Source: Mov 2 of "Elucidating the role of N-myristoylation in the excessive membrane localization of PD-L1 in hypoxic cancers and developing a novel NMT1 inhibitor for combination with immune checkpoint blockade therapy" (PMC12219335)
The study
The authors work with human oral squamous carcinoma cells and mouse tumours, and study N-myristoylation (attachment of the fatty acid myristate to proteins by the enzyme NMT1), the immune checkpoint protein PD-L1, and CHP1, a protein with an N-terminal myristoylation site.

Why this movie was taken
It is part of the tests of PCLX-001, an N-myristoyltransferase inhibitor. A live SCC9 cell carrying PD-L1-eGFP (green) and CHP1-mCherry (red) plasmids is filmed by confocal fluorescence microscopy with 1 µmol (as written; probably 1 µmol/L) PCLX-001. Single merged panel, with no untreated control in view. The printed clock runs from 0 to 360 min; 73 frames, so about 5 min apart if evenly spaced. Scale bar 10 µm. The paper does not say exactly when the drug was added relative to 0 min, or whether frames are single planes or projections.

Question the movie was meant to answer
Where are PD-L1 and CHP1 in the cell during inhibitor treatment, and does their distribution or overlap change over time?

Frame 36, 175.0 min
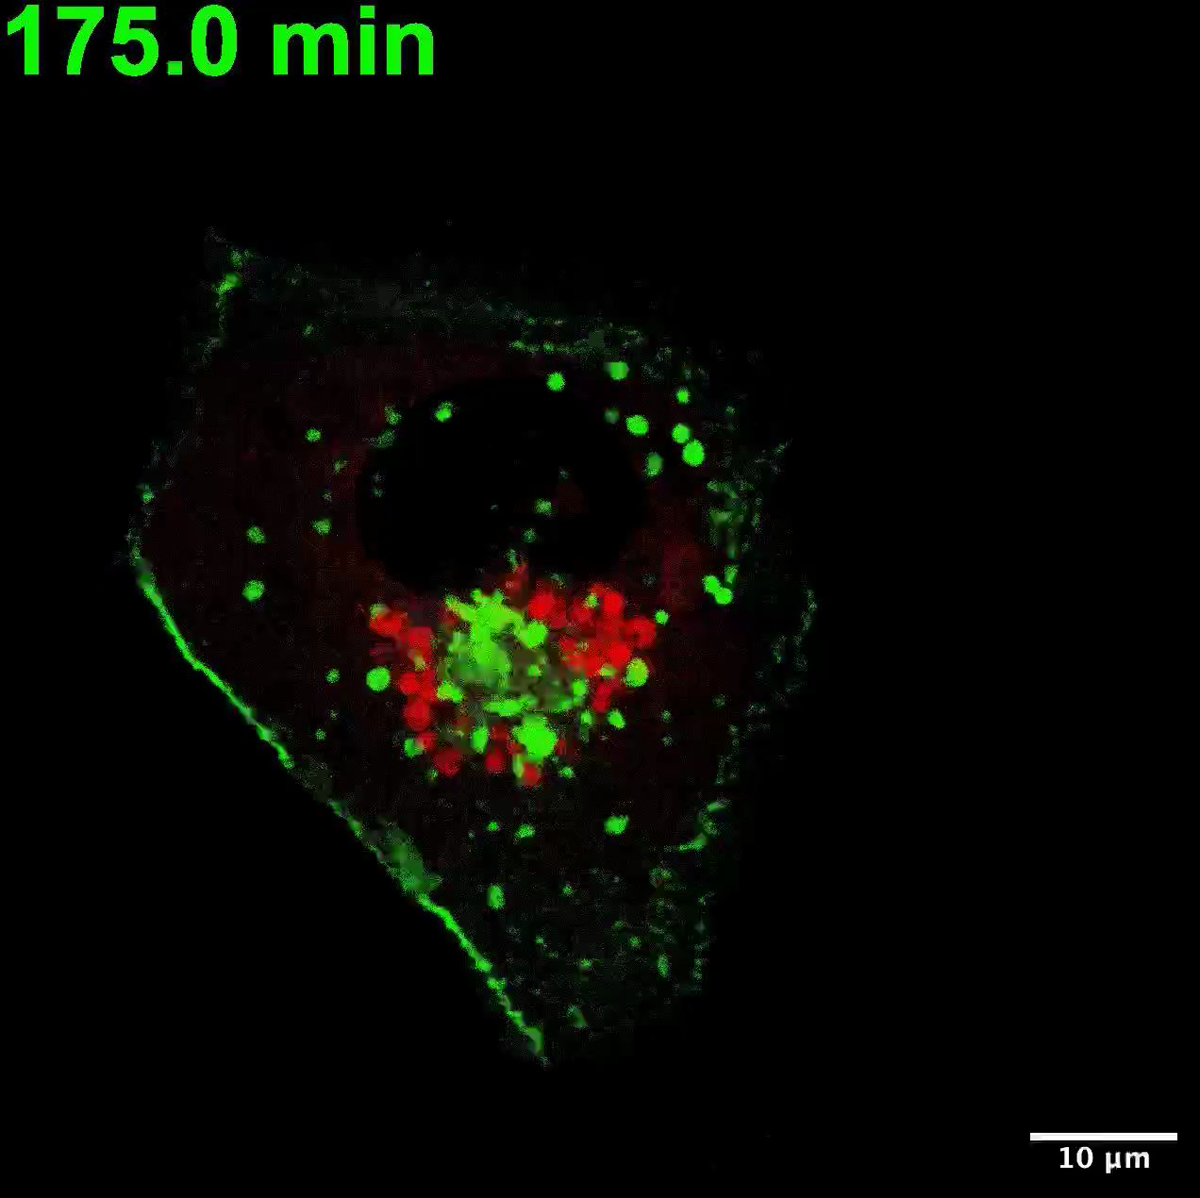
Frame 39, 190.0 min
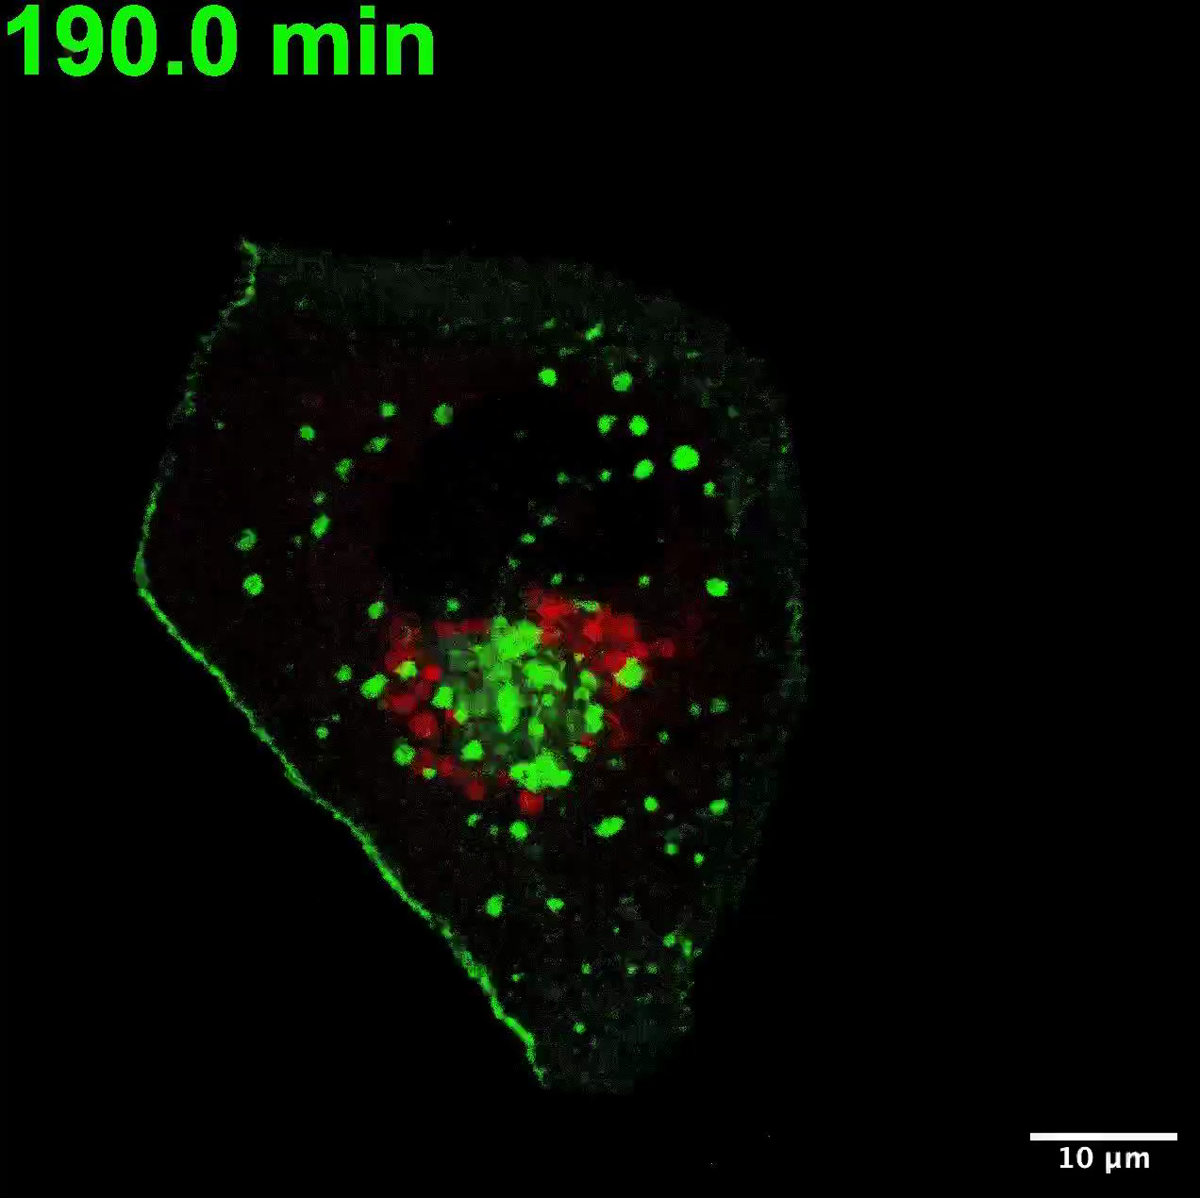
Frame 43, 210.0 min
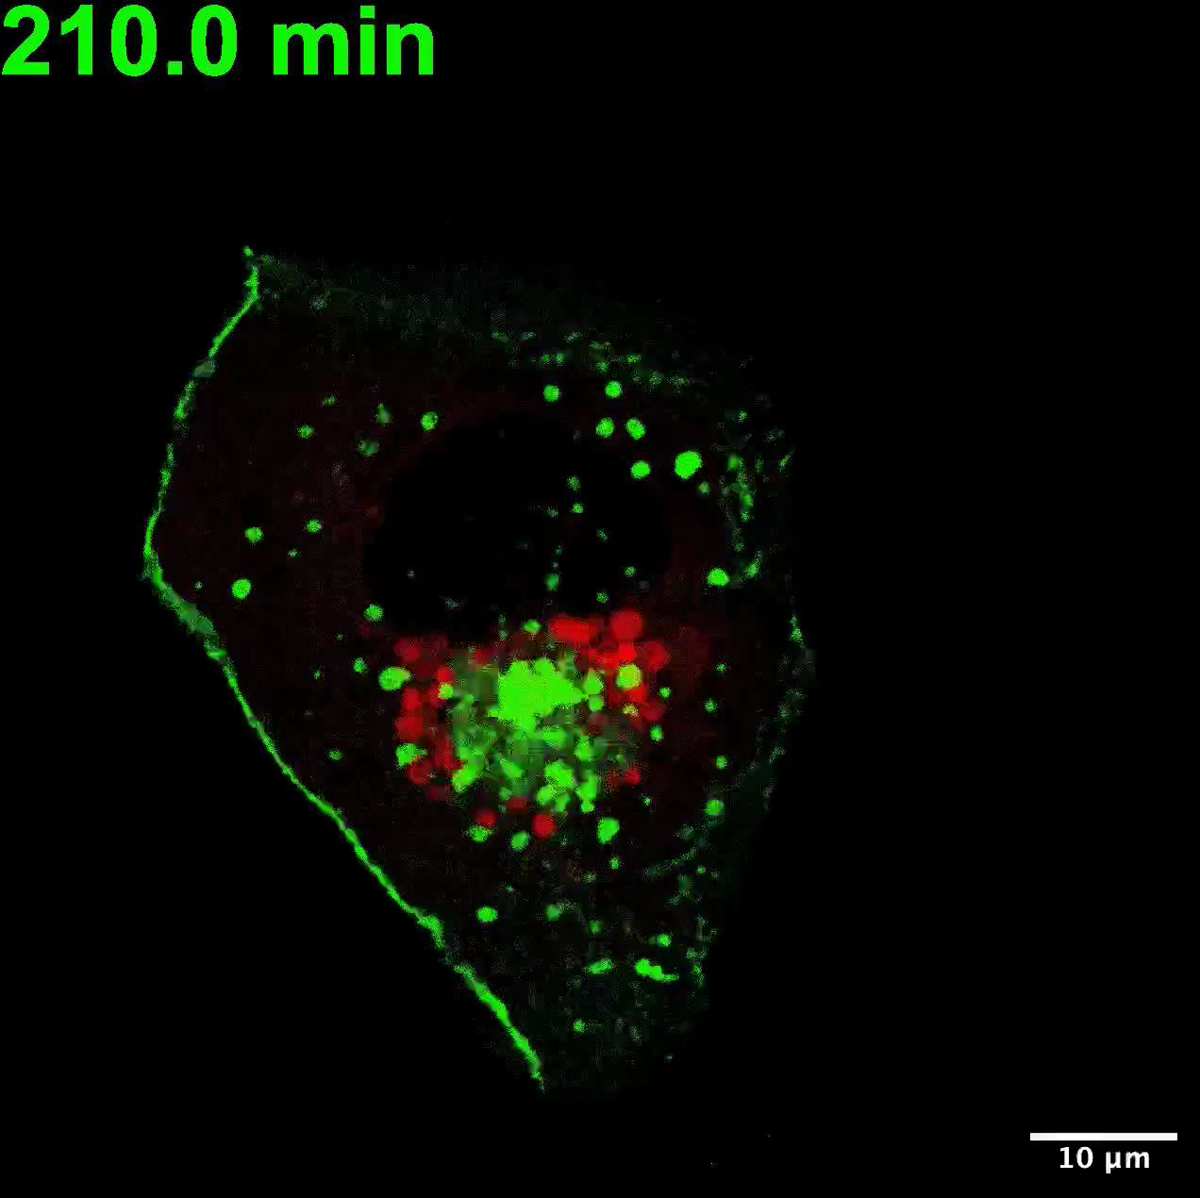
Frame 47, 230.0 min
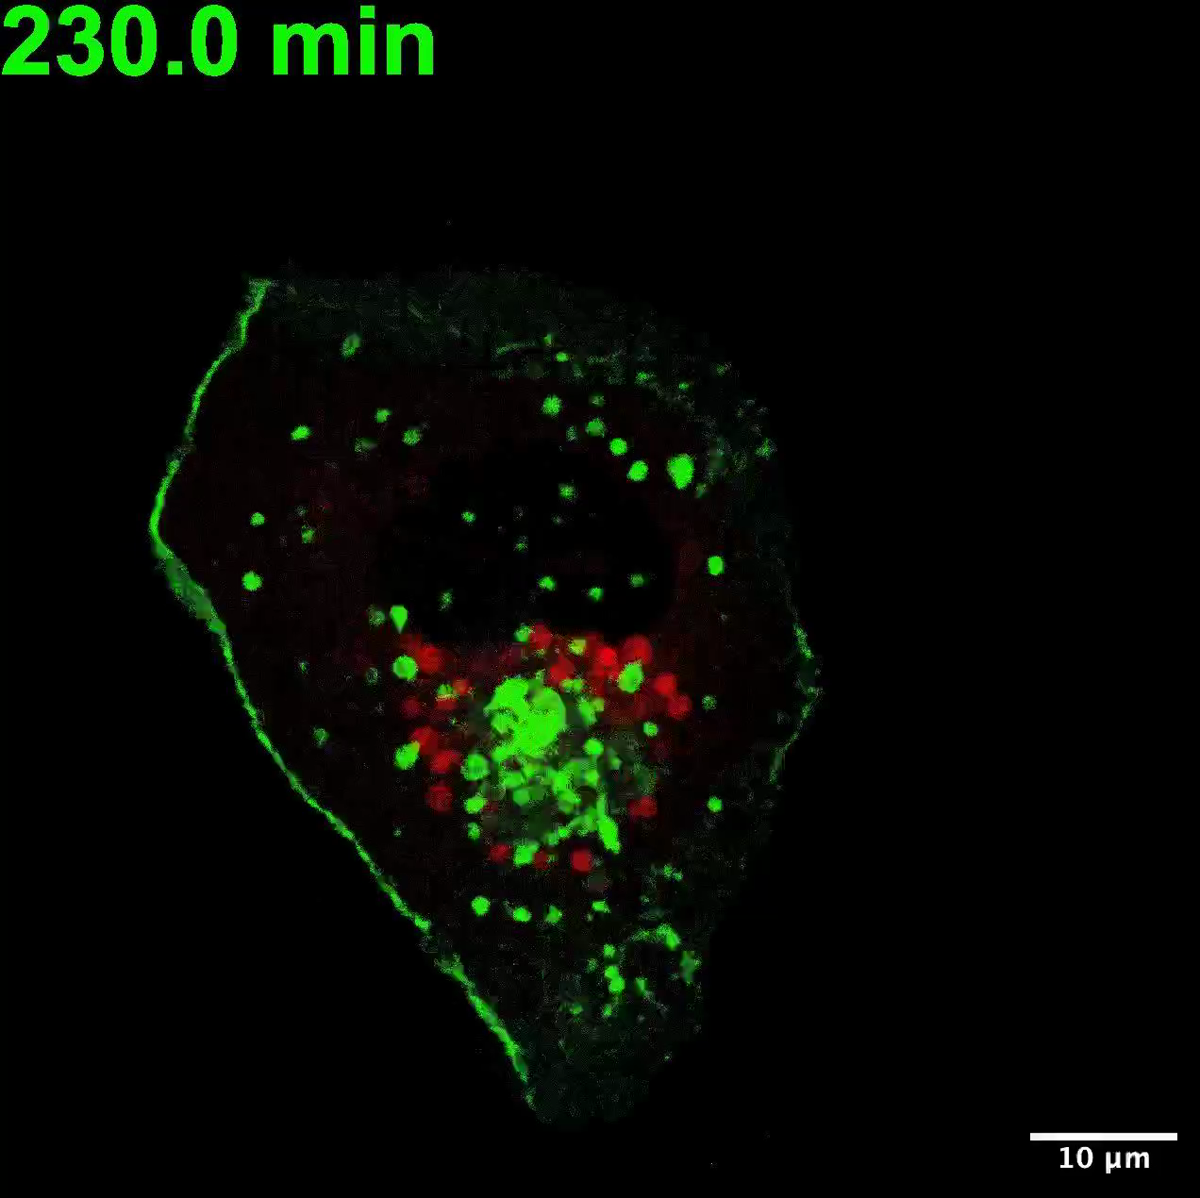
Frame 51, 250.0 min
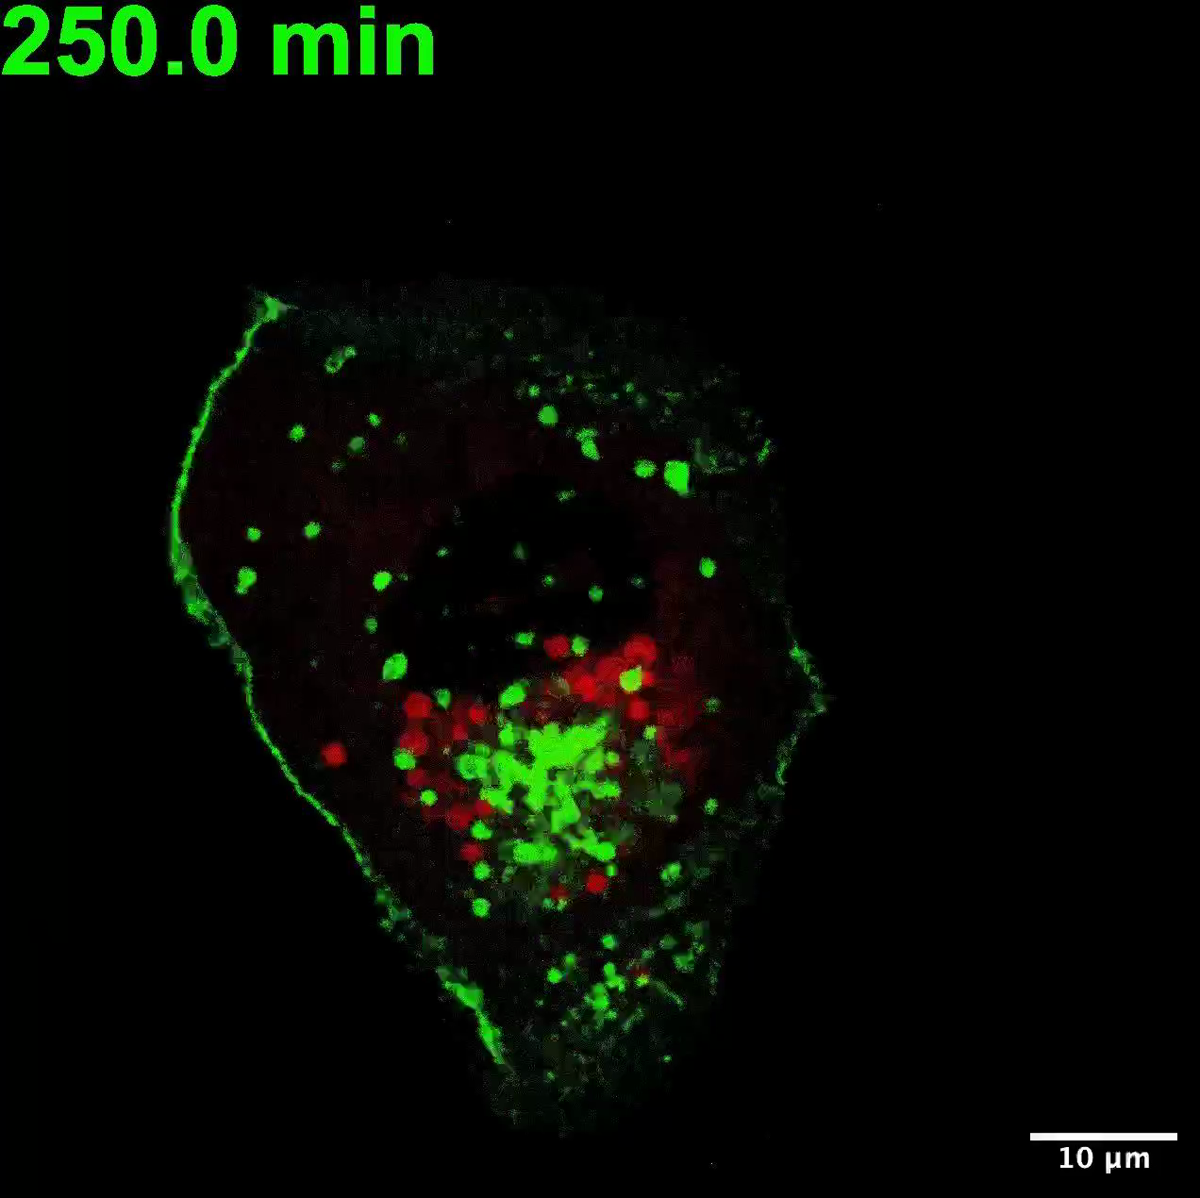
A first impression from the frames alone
Some PD-L1 carriers stay fixed in the field while the nucleus, core and CHP1 bodies slide past them. Seen: one bright carrier keeps nearly the same field position, within about 1 µm by eye, from 170 to 360 min. It may be the same carrier back to 100 min with slow drift. Over that time the nuclear edge facing the core travels roughly 12 µm toward the tip and passes it. The carrier starts among CHP1 bodies on the tip side of the nucleus and ends inside the nuclear outline. Two more carriers, one toward the straight edge and one between them, are similarly fixed from about 230 to 265 min, and all three keep their spacing to 360 min. This corrects note 13: the carrier did not leave the CHP1 group; the group moved past it. Its double labelling faded as CHP1 bodies moved away, which supports overlap in depth. Inference: these carriers are anchored to the ventral membrane or adhesions, and the nucleus glides over them. That would make two PD-L1 pools, one tethered to the substrate side and one mobile with the core. It also argues strongly against stage drift.

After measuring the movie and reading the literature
Nucleus slides past nearly fixed PD-L1 vesicles
In one drug-treated cancer cell, the nucleus moved about 13 µm over three hours while one bright PD-L1 vesicle stayed within about 0.6 µm of its place, and 25 of 25 long vesicle tracks moved less than the nucleus did.

What cannot be tested comes first. This is one cell in one movie, with no untreated control, depth information, nuclear dye or adhesion marker. The only other movie file is pixel-identical in the six frames compared. Anchoring to the substrate side is therefore a guess, and the drug's role is unknown.

The observation itself is real. A bright PD-L1 carrier at the edge of the larger CHP1 group is found in 39 of 39 frames from 170 to 360 min, never more than 0.63 µm from its mean position, while the nucleus moves 13 µm toward the tip and passes over it. It can be followed by eye as one object. Two further carriers stay nearby and keep their spacing, but wander more.

The behaviour is not confined to these three. Of 25 PD-L1 tracks lasting at least 20 frames, 25 moved less in the field than relative to the nucleus (median 1.9 versus 11 µm); 42 of 44 earlier tracks agree. These are a minority of the detected vesicles, chosen by trackability, which favours slow ones. Kymographs show flat carrier traces crossed by the moving core. By centroid the green core travels about as far as the nucleus and the CHP1 group rather less. Tracking individual bodies supports this only in part: 9 of 13 red tracks kept nuclear speed late on, but about 14% of 29 did earlier, and few green core tracks did at either time. A distinct mobile PD-L1 pool is thus not shown vesicle by vesicle.

The simplest explanation is that nucleus and perinuclear cluster reposition while scattered endosome-like carriers remain behind. Stage drift cannot move one part of a cell past another, and carriers docked to the nucleus should have moved with it. Red on the bright carrier follows its surroundings (r = 0.88), fitting overlap with passing CHP1 bodies.

Tethering is weakly supported. The bright carrier is more confined than a random walk with its own steps (p = 0.0004); the other two are not (p = 0.15, 0.39). Rear carriers creep up to 5.6 µm. In the first hour 36 tracks shifted together by 3.8 µm, from stage settling or gliding; a stationary background speck cannot decide which.

The paper uses this cell for colocalisation; Fig. 6N prints stills without comment. The nearest work opened shows nuclei sliding over immobile ventral stress fibres; what is left as new is only that PD-L1 carriers are among the things passed.

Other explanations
1) Stage drift or registration: cannot give about 11 µm of motion of the nucleus relative to carriers; <5% for the main effect. It, or whole-cell gliding, may explain the common -3.8 µm shift of frames 2-12. A background speck stays at (878, 204) within about 1 px where detected but ignores that shift, so it cannot certify the stage.
2) Different carriers taking the same place: about 5% for R (39 of 39 frames, viewed); 10-15% for L before frame 43, when it lay in a crowd.
3) Carriers docked on the nuclear envelope or in invaginations: they should move with the nucleus; 0 of 5 green tracks in the outline did in frames 52-66 and 0 of 3 in 35-52. <5% for those tracked.
4) Selection of slow objects: long tracks favour slow, isolated carriers. The 0.95 µm gate admits nuclear speed (about 0.4 µm per frame), and 9 of 13 red tracks at nuclear speed were caught, but with a looser gate (1.36 µm) and in one window only. Inflated fixed fraction is likely (about 40%); it does not affect R.
5) Vesicles or debris outside the cell, under it: not excluded, no surface label; about 7%.
6) Slow cytoplasm with no anchor: not separable from tethering for L, M and most tracks; about 50%, contained in the best explanation.

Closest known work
NEAREST: PMC9120458 (passages opened): the nucleus moves with dorsal actin cables and does not connect to immobile ventral stress fibres, in wound-edge cells. Same: nucleus sliding over fixed structures. Left as new: that PD-L1 carriers in one inhibitor-treated SCC9 cell are among the things a moving nucleus passes.
PMC4930482 (passages opened): relatively immobile perinuclear endosome cloud and mobile periphery, imaged over about 5 min. Here, over hours, the core centroid moves with the nucleus and long-tracked dispersed carriers stay; different timescale and frame.
PMC8316374 (passages opened): SNX19 tethers endolysosomes to the ER and confines them; a candidate mechanism.
PMC11094012 (passages opened): review of organelle anchoring and nuclear positioning.
PMC4579783 (abstract passage only): low-mobility endosomes associated with the nuclear envelope; predicts co-motion, not seen here.
PMC9951344 (passages opened): GFP-PD-L1 puncta colocalise with Rab5, EEA1, Rab11, LAMP1; supports endosomal identity.
PMC7371688 (passages opened): NMT inhibition impairs lysosomal degradation; no motility data in passages read.
PMC13703789, PMC7923692 (not opened; abstracts): lysosomes near focal adhesions.

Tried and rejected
Background speck as proof of a stable stage: rejected, it also stays still during the common 3.8 µm early shift. Shared registration jitter: step correlations -0.05 to 0.28, so none detected. Intrinsic double labelling of R: no red excess in frames 35-46; a small late excess (32 v 11) was not tested for bleed-through. MOESM10 as replicate: identical in the 6 frames compared. Linking of crowded green core and red bodies: gave little co-motion outside the 52-66 red tracks and was judged unreliable; centroids and kymographs used instead, a choice that favours my reading. Confinement of L and M: failed (p = 0.15, 0.39). Nuclear segmentation in frames 10-24 is unstable and brightness dips at frames 13-15, so the 42 of 44 result for frames 16-35 is approximate. Not run, call limit nearly reached: same-gate red and green tracking, and a tracking-free correlation inside the nuclear outline. Checks failed partway; missing parts rerun in 30 and 36.

